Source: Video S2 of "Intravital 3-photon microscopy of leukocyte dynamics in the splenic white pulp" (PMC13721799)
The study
The authors surgically expose and stabilise the spleen of living, anaesthetised mice on a custom platform, image deep inside it with 3-photon microscopy (1,300 nm), and analyse how immune cells move there.

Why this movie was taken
It shows one recording before and after image processing (Cellpose denoising, then autofluorescence and drift correction in Cecelia). The mouse is an XCR1-Venus reporter (type 1 conventional dendritic cells, green) that received lymphocytes from ubiquitous-tdTomato mice (ubiTomato, white). Second harmonic generation (SHG, magenta) shows collagen without a label. The field is probably white pulp, which the authors recognise by its collagen fibres. The left panel appears to be the original; the right is the corrected movie and begins with a title card. Typical stacks were 13 planes, 3 µm apart, every 30 s. Printed clocks run from 0:00:00 to about 0:45:00 (h:min:s); the right clock can differ slightly from the left. The scale bar appears to read 25 µm.

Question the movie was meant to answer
How do the original and processed versions compare in the appearance and position of cells and collagen over time?

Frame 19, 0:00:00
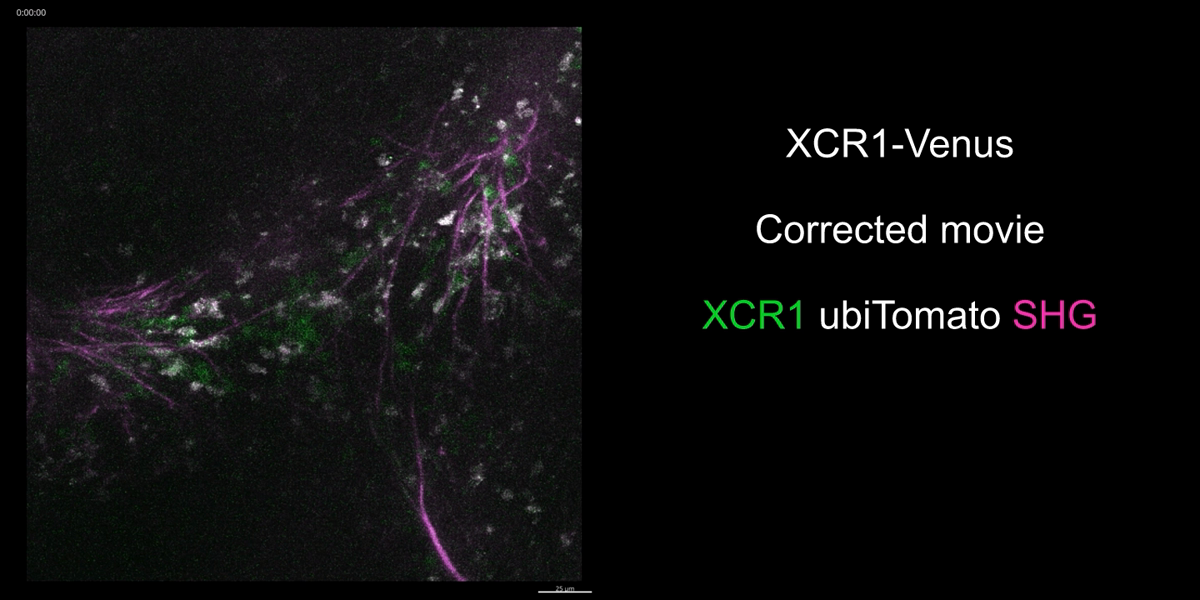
The white pulp is the spleen's lymphoid compartment, where recirculating lymphocytes leave the blood and search for antigen on resident dendritic cells. In other work, stromal reticular cells ensheath collagen fibres around arterioles and in T-cell zones, and lymphocytes crawl along this network. XCR1⁺ type 1 dendritic cells are specialised for cross-presenting antigen to CD8 T cells, which can attract them by releasing XCL1, the XCR1 ligand. The recording can show whether transferred lymphocytes move past these dendritic cells while collagen serves as a fixed landmark, and how much apparent motion is really the living spleen shifting with breathing and pulse.

At the start, collagen forms two splayed fibre bundles, probably perivascular or trabecular, plus one thicker strand running away from them. Tomato-bearing lymphocytes crowd among the fibres and along the band joining the bundles, often clumped, with scattered cells beyond. XCR1-Venus is dim and patchy in the same band, so dendritic cells and lymphocytes share territory, though overlap here does not prove contact. The dark flanks need not be empty, since host lymphocytes are unlabelled. In this uncorrected view, autofluorescent macrophages could add to either cell signal. Only the original is shown yet, and one time point cannot reveal motility.

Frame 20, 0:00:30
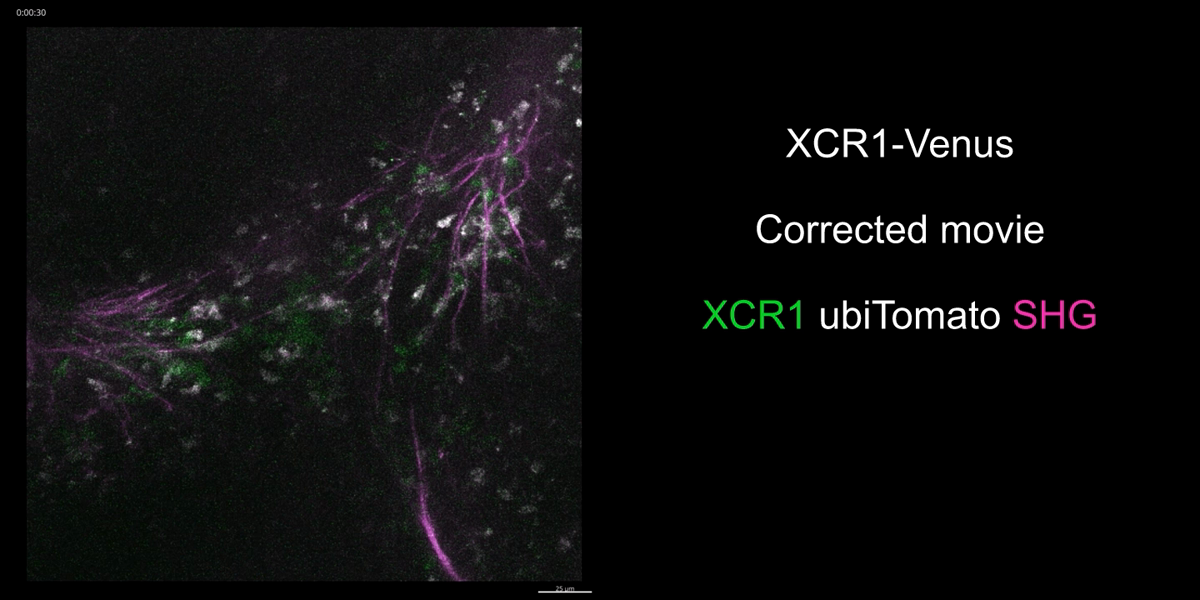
The living tissue shifts slightly while most of its cells keep their neighbours. Both collagen bundles, the thick strand and the bright lymphocytes beside the upper fibres all move the same way by roughly 1 µm. Collagen does not crawl, so this shared movement is probably breathing, pulse or slow settling of the spleen. It is similar everywhere, so no bending of the tissue is evident.

Measured against that, at least one lymphocyte moves on its own. A cell below the central XCR1-Venus patch ends about 6 µm farther from the left bundle with a changed outline, if it is the same cell. In other work, T cells in lymphoid tissue crawl at about 10 µm/min, so such a step is plausible, but one interval cannot rule out a cell shifting in depth. The bright lymphocyte beside the upper fibres hardly leaves its place. The XCR1-Venus patches keep theirs too, consistent with resident dendritic cells.

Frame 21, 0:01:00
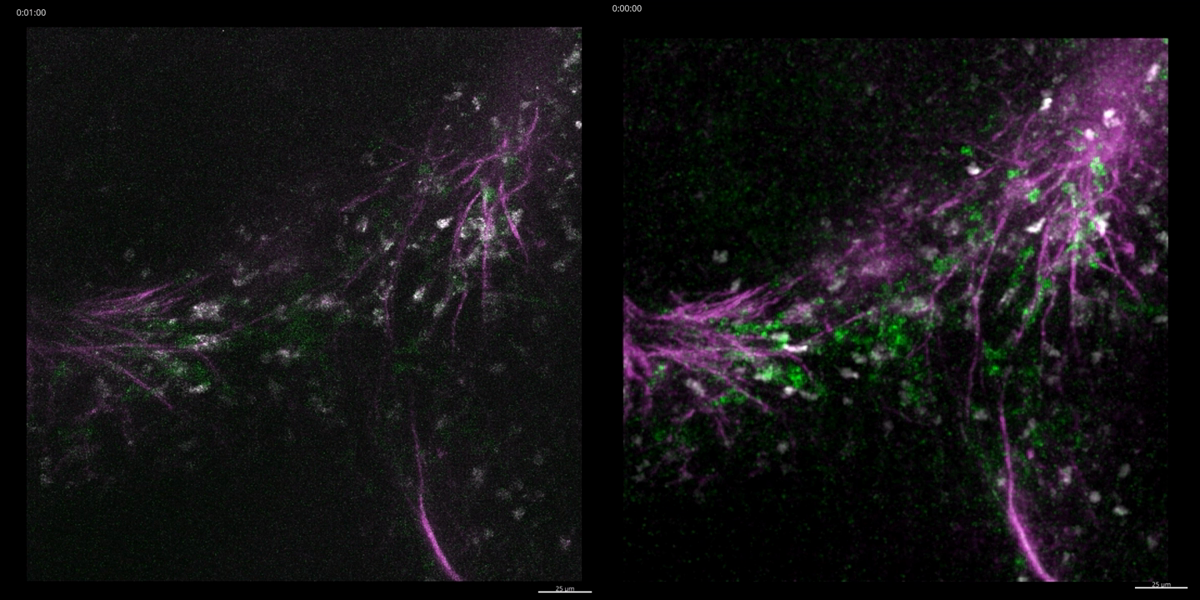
The living tissue changes little over these 30 seconds. In the original view most lymphocytes and XCR1-Venus patches keep their neighbours, and the bright cell beside the upper fibres stays close to its place. Small changes in which fibres and cells look bright there fit slight tissue motion or a depth shift.

The corrected recording now starts at its own time zero, so the sudden extra detail comes from processing, not cell activation or new collagen. It refines the earlier description of patchy Venus: around the upper bundle, XCR1⁺ dendritic cells appear as compact bodies between and along the fibres, some in short rows, while the central territory stays more clustered. Many tomato-bearing lymphocytes remain after autofluorescence correction, which supports their identity, and several lie within a cell's width of a dendritic cell. Fine collagen strands reach between the bundles, probably marking the stromal scaffold both cell types occupy. Proximity permits antigen scanning but does not show it. The panels' clocks differ by a minute, so positions across them cannot be read as movement.

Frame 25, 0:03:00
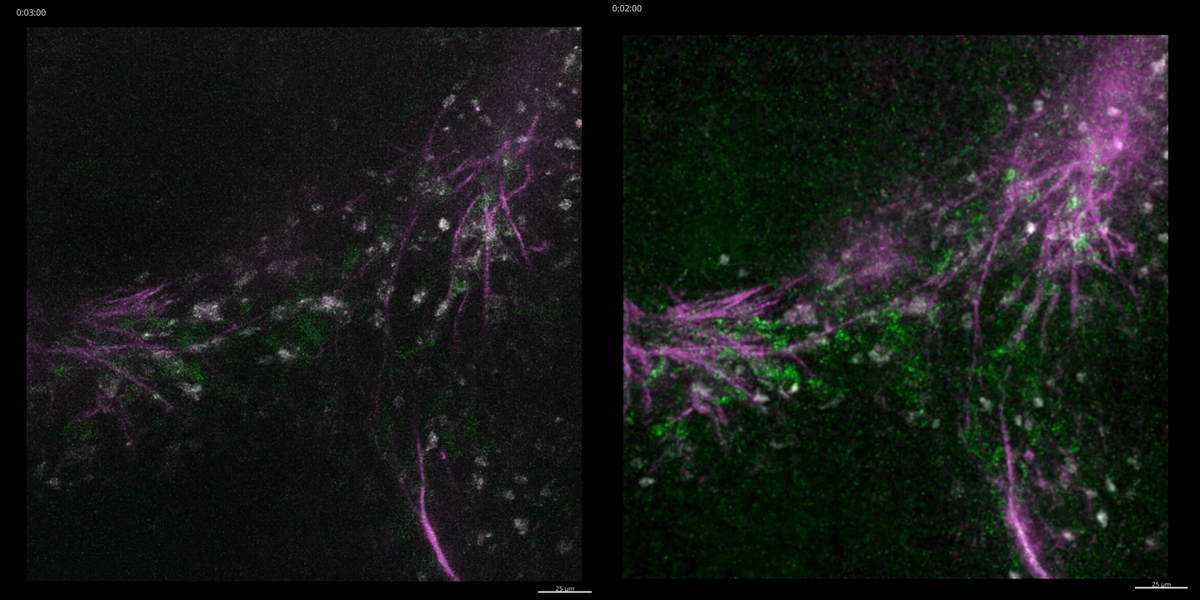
Lymphocytes are showing different behaviours within a nearly stable scaffold. The corrected view replays the original's opening minutes, and the cell that first stepped aside below the central XCR1-Venus cluster continues away from the left bundle. It covers about 17 µm in 90 seconds before its identity becomes uncertain. That is about 11 µm/min, near the pace at which T cells search lymphoid tissue in other work, and the collagen nearby does not move with it, so this is probably active crawling. On the upper flank, another lymphocyte creeps roughly 9 µm away from the upper bundle and is then lost.

By contrast, a bright lymphocyte between the upper bundle's inner fibres stays put while changing outline, and lymphocyte signal persists beside the Venus cluster below the left bundle. A retained scanning contact is possible, but so is replacement. A larger, granular pale body at the left bundle's edge does not move at all, which suits an autofluorescent macrophage better than a clump of lymphocytes. Venus clusters hold position. Lymphocytes, Venus and collagen all dim together in the original, so altered expression is unlikely, and the Venus haze is probably noise amplified from a weaker signal.

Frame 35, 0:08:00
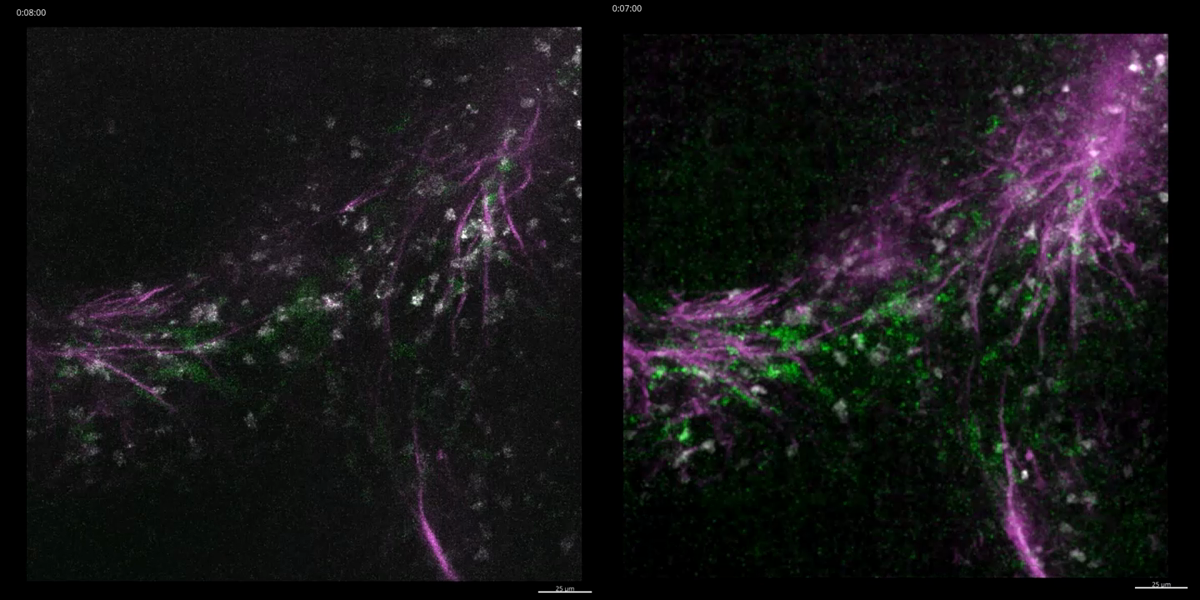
Lymphocytes continue to trade places around dendritic cells that mostly stay put, and some of their groupings last only minutes. In the corrected view, two or three lymphocytes gather around a pale granular body below the central XCR1-Venus cluster over the first few minutes, then loosen by the end. The body itself never moves and is probably a macrophage. Collagen holds its position, so drift does not explain this. The lymphocytes are probably pausing to scan, although crossing paths or movement in depth could contribute. XCL1, made mainly by activated CD8 T cells and NK cells (PMC6277777), would draw XCR1⁺ dendritic cells toward lymphocytes, and the clusters show no such movement.

Beside the Venus cluster below the left bundle, a bright lymphocyte that has lingered for several minutes stretches and leaves at about 6 µm/min, a stop followed by renewed crawling. Between the upper bundle's inner fibres, another is still held after seven minutes, shifting only a few micrometres as its outline goes from round to triangular. Venus haze rises and falls opposite to the original's strength, supporting a processing origin.

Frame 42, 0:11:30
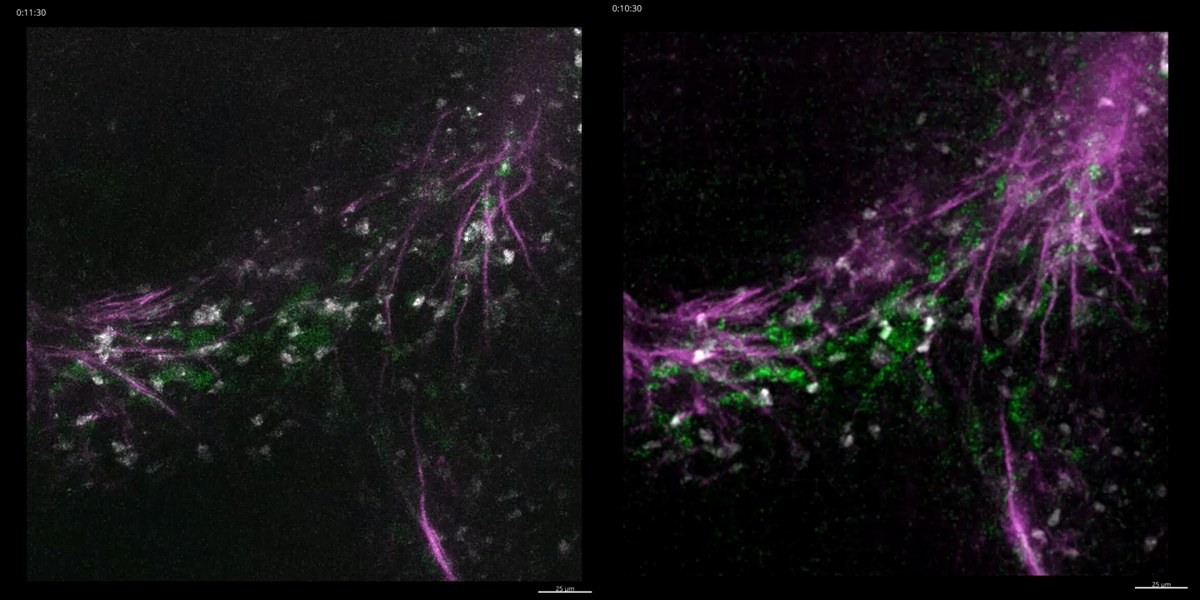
Lymphocytes now split clearly into crawling and lingering cells, the mix expected when T cells search a dendritic-cell territory. In the corrected view, one lymphocyte beyond the tip of the left bundle's lower fibre appears to move back toward the XCR1-Venus-rich strip, covering about 14 µm in the last 90 seconds, or roughly 10 µm/min. A second, below the central band, moves steadily away from it at only about 4 µm/min. Neighbouring collagen barely shifts, so both movements are probably active.

Between the upper bundle's inner fibres, the bright lymphocyte held there since the start is lost at 0:11:00. It had stayed for at least nine and a half minutes, changing shape within about 5 µm, as if probing in place. Others remain: a pale rounded one beside the central Venus cluster, and a bright group inside the left bundle, evident midway through the interval. By the end, several bright lymphocytes flank the central cluster, one settling on its near edge. This fits repeated scanning stops and new visitors, but antigen recognition is not shown, and some arrivals may simply have risen into the imaged depth.

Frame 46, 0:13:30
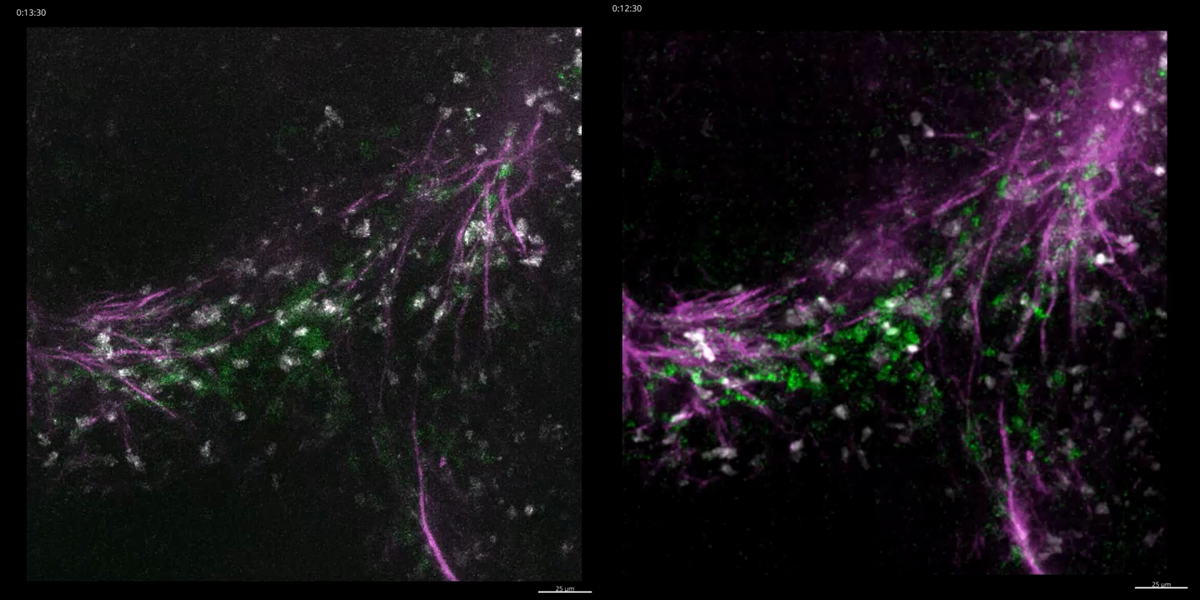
Around the central XCR1-Venus cluster, lymphocyte visits now differ clearly in length, with longer and briefer stays side by side. In the corrected view, one bright lymphocyte on the cluster's near edge stays within a few micrometres for the full two minutes, and the pale rounded cell beneath it again holds its place. Two bright lymphocytes on the far edge change outline and are lost within about a minute. A longer stay fits dendritic-cell scanning, but could also reflect confinement or replacement by another cell.

Along the left bundle's lower fibre, one lymphocyte, if correctly followed, moves toward the fibre's root, covering roughly 18 µm, with its largest step last. It is probably using stroma along the collagen as a path. The bright group deeper in that bundle stays but turns from compact to elongated, either one cell stretching or neighbours separating.

Lymphocytes newly seen on the upper flank at the end could have risen from another depth. Venus clusters and collagen stay in place.

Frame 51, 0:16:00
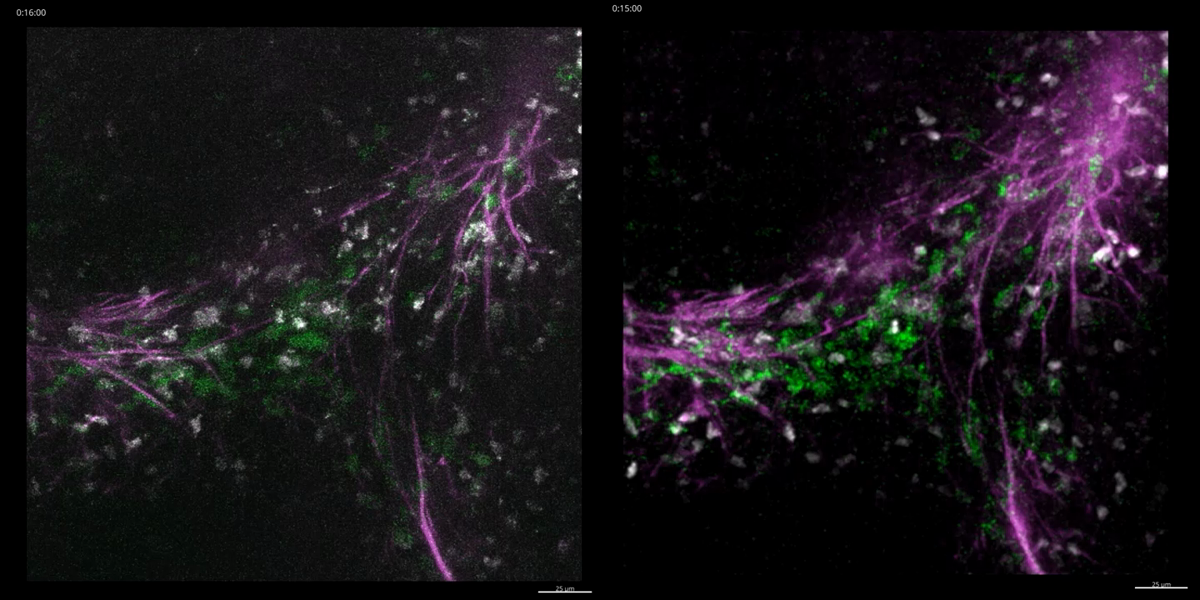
Lymphocytes keep sampling the XCR1-Venus territory, with long and short visits side by side. In the corrected view, the bright lymphocyte on the near edge of the central cluster still shifts only about 3 µm while changing outline, so its visit now approaches five minutes. Another, roughly 12 µm away on the cluster's far side, is lost after about a minute. The pale rounded cell nearby stays close to its place. Prolonged scanning or confinement could explain such stays.

In the left bundle, the bright lymphocyte group loosens into elongated bodies, and its bright part shifts about 10 µm toward the fibres' root before dimming, so its members are probably crawling apart. Lymphocyte signal grows among the lower fibre tips of the upper bundle, and a new elongated cell between the bundles shifts about 7 µm and rounds up within a minute. Below the left bundle, a pale lymphocyte moves outward at about 5 µm/min while a brighter neighbour creeps back the other way.

Dendritic-cell clusters and collagen hold position, so these are mainly lymphocyte movements, with no shared direction toward any dendritic cell.

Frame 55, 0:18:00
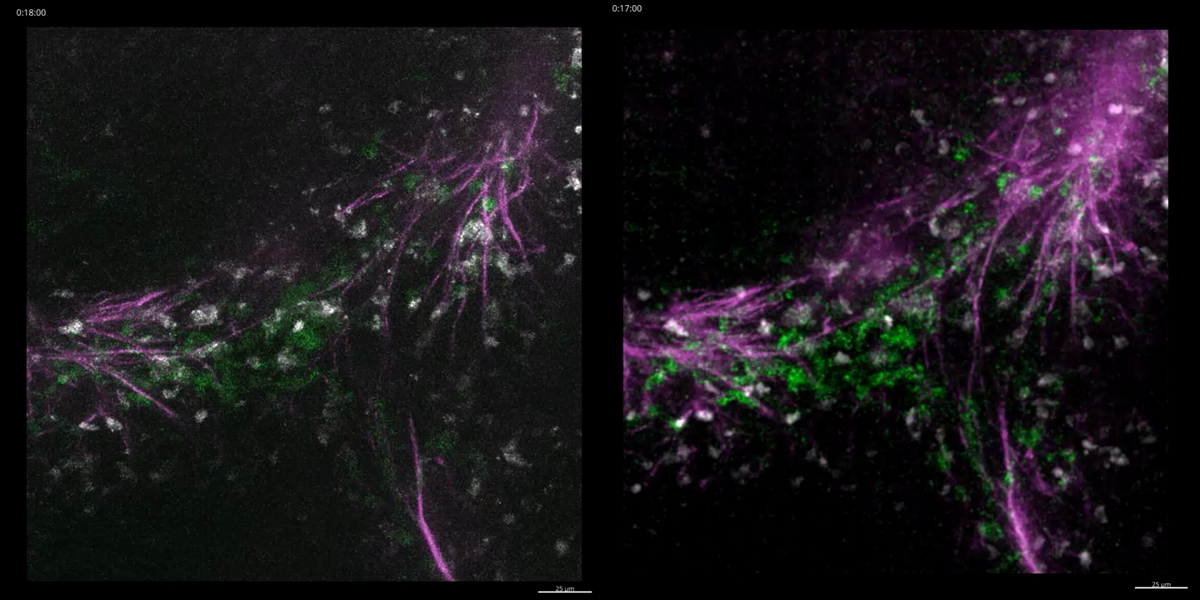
Lymphocytes are sorting further into long stays and rapid turnover. In the corrected view, the bright lymphocyte on the central XCR1-Venus cluster stays within about 4 µm as it changes from elongated to compact. Its visit has now lasted about seven minutes, favouring sustained scanning or local confinement over passing through.

The bright lymphocytes at the right-hand edge of the upper bundle show the opposite: they hold for 30 seconds, then thin out, leaving a narrow bright cell along one fibre and dimmer bodies nearby. They probably disperse or change depth, since the fibres remain. Two bright cells on the upper flank are also lost. Near the thick collagen strand, a curved, elongated cell appears briefly, a shape typical of crawling, though its path is unclear.

Not every bright body is a lymphocyte. The clump inside the upper bundle persists in the original but is much weaker after correction and does not move, as expected of autofluorescent macrophages. The granular bodies beside the left bundle and below the central cluster are equally motionless and probably of the same kind.

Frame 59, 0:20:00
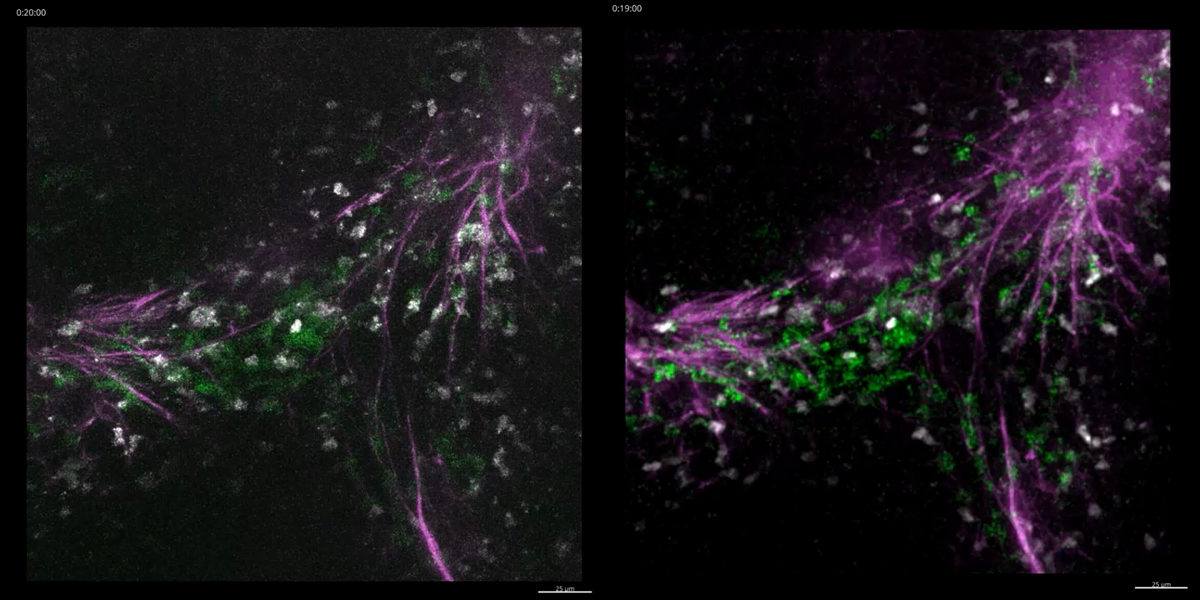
Lymphocytes around the central XCR1-Venus cluster are mostly lingering, while retention below the left bundle breaks down. In the corrected view, the bright lymphocyte on the cluster stays within about 3 µm, extending its visit to about nine minutes. That is long for a cell free to crawl and fits sustained dendritic-cell scanning, though confinement remains possible.

Below the left bundle, two bright lymphocytes sit side by side for 90 seconds, shifting only about 3 µm/min, before one is lost and the other dims. A neighbour below the central band stays nearly still, stretches, then also disappears within 30 seconds, as if leaving by crawling or changing depth. An elongated lymphocyte appears beside the thick collagen strand and stays for the last two time points.

The small pale cell beside the central cluster brightens and lengthens at the end. Its changing outline marks it as a lingering lymphocyte, unlike the larger granular body next to it, which keeps its form and place.

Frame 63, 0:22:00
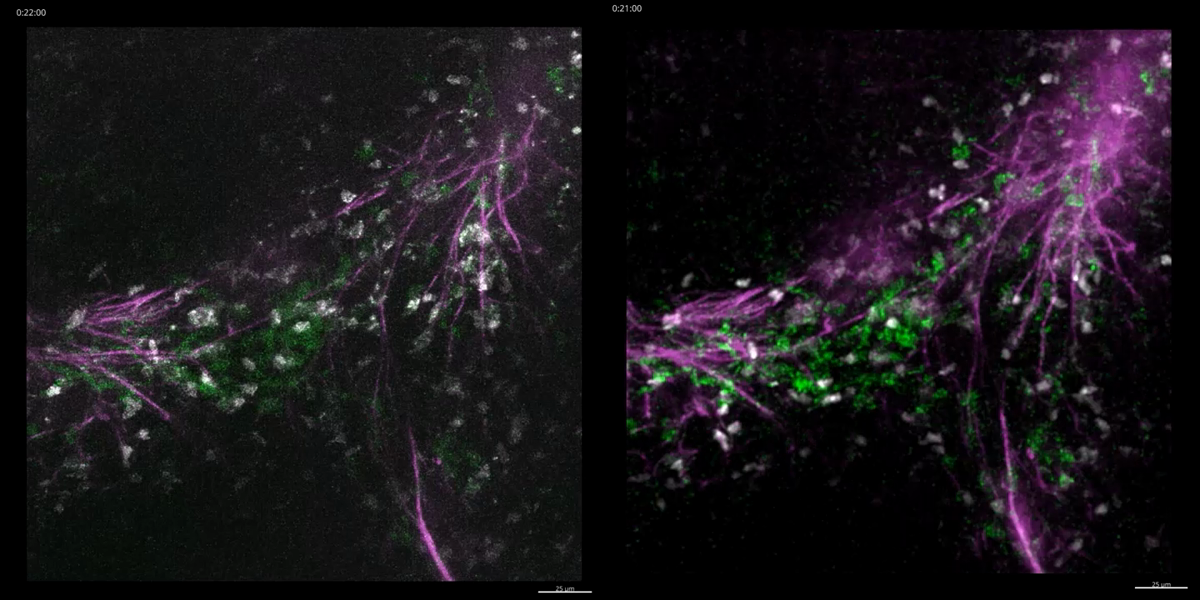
Some lymphocytes on XCR1⁺ dendritic cells are now practically arrested, while others probe or creep along fibres. In the corrected view, the bright lymphocyte on the central Venus cluster shifts only about 1 µm in two minutes and stays compact and bright, taking its visit to about eleven minutes. In other work, T cells slow and arrest on dendritic cells that present their antigen (PMC9222560), but recognition is not shown here and an inert or dying cell is possible. A second lymphocyte at the cluster's lower edge holds for the last 90 seconds.

By the upper bundle's fibre tips, one lymphocyte reshapes from compact to crescent to lobed without travelling more than about 5 µm, as if probing in place. Its neighbour stretches and creeps roughly 8 µm along the fibres past a dendritic cell, probably guided by stroma. The collagen beside both barely moves.

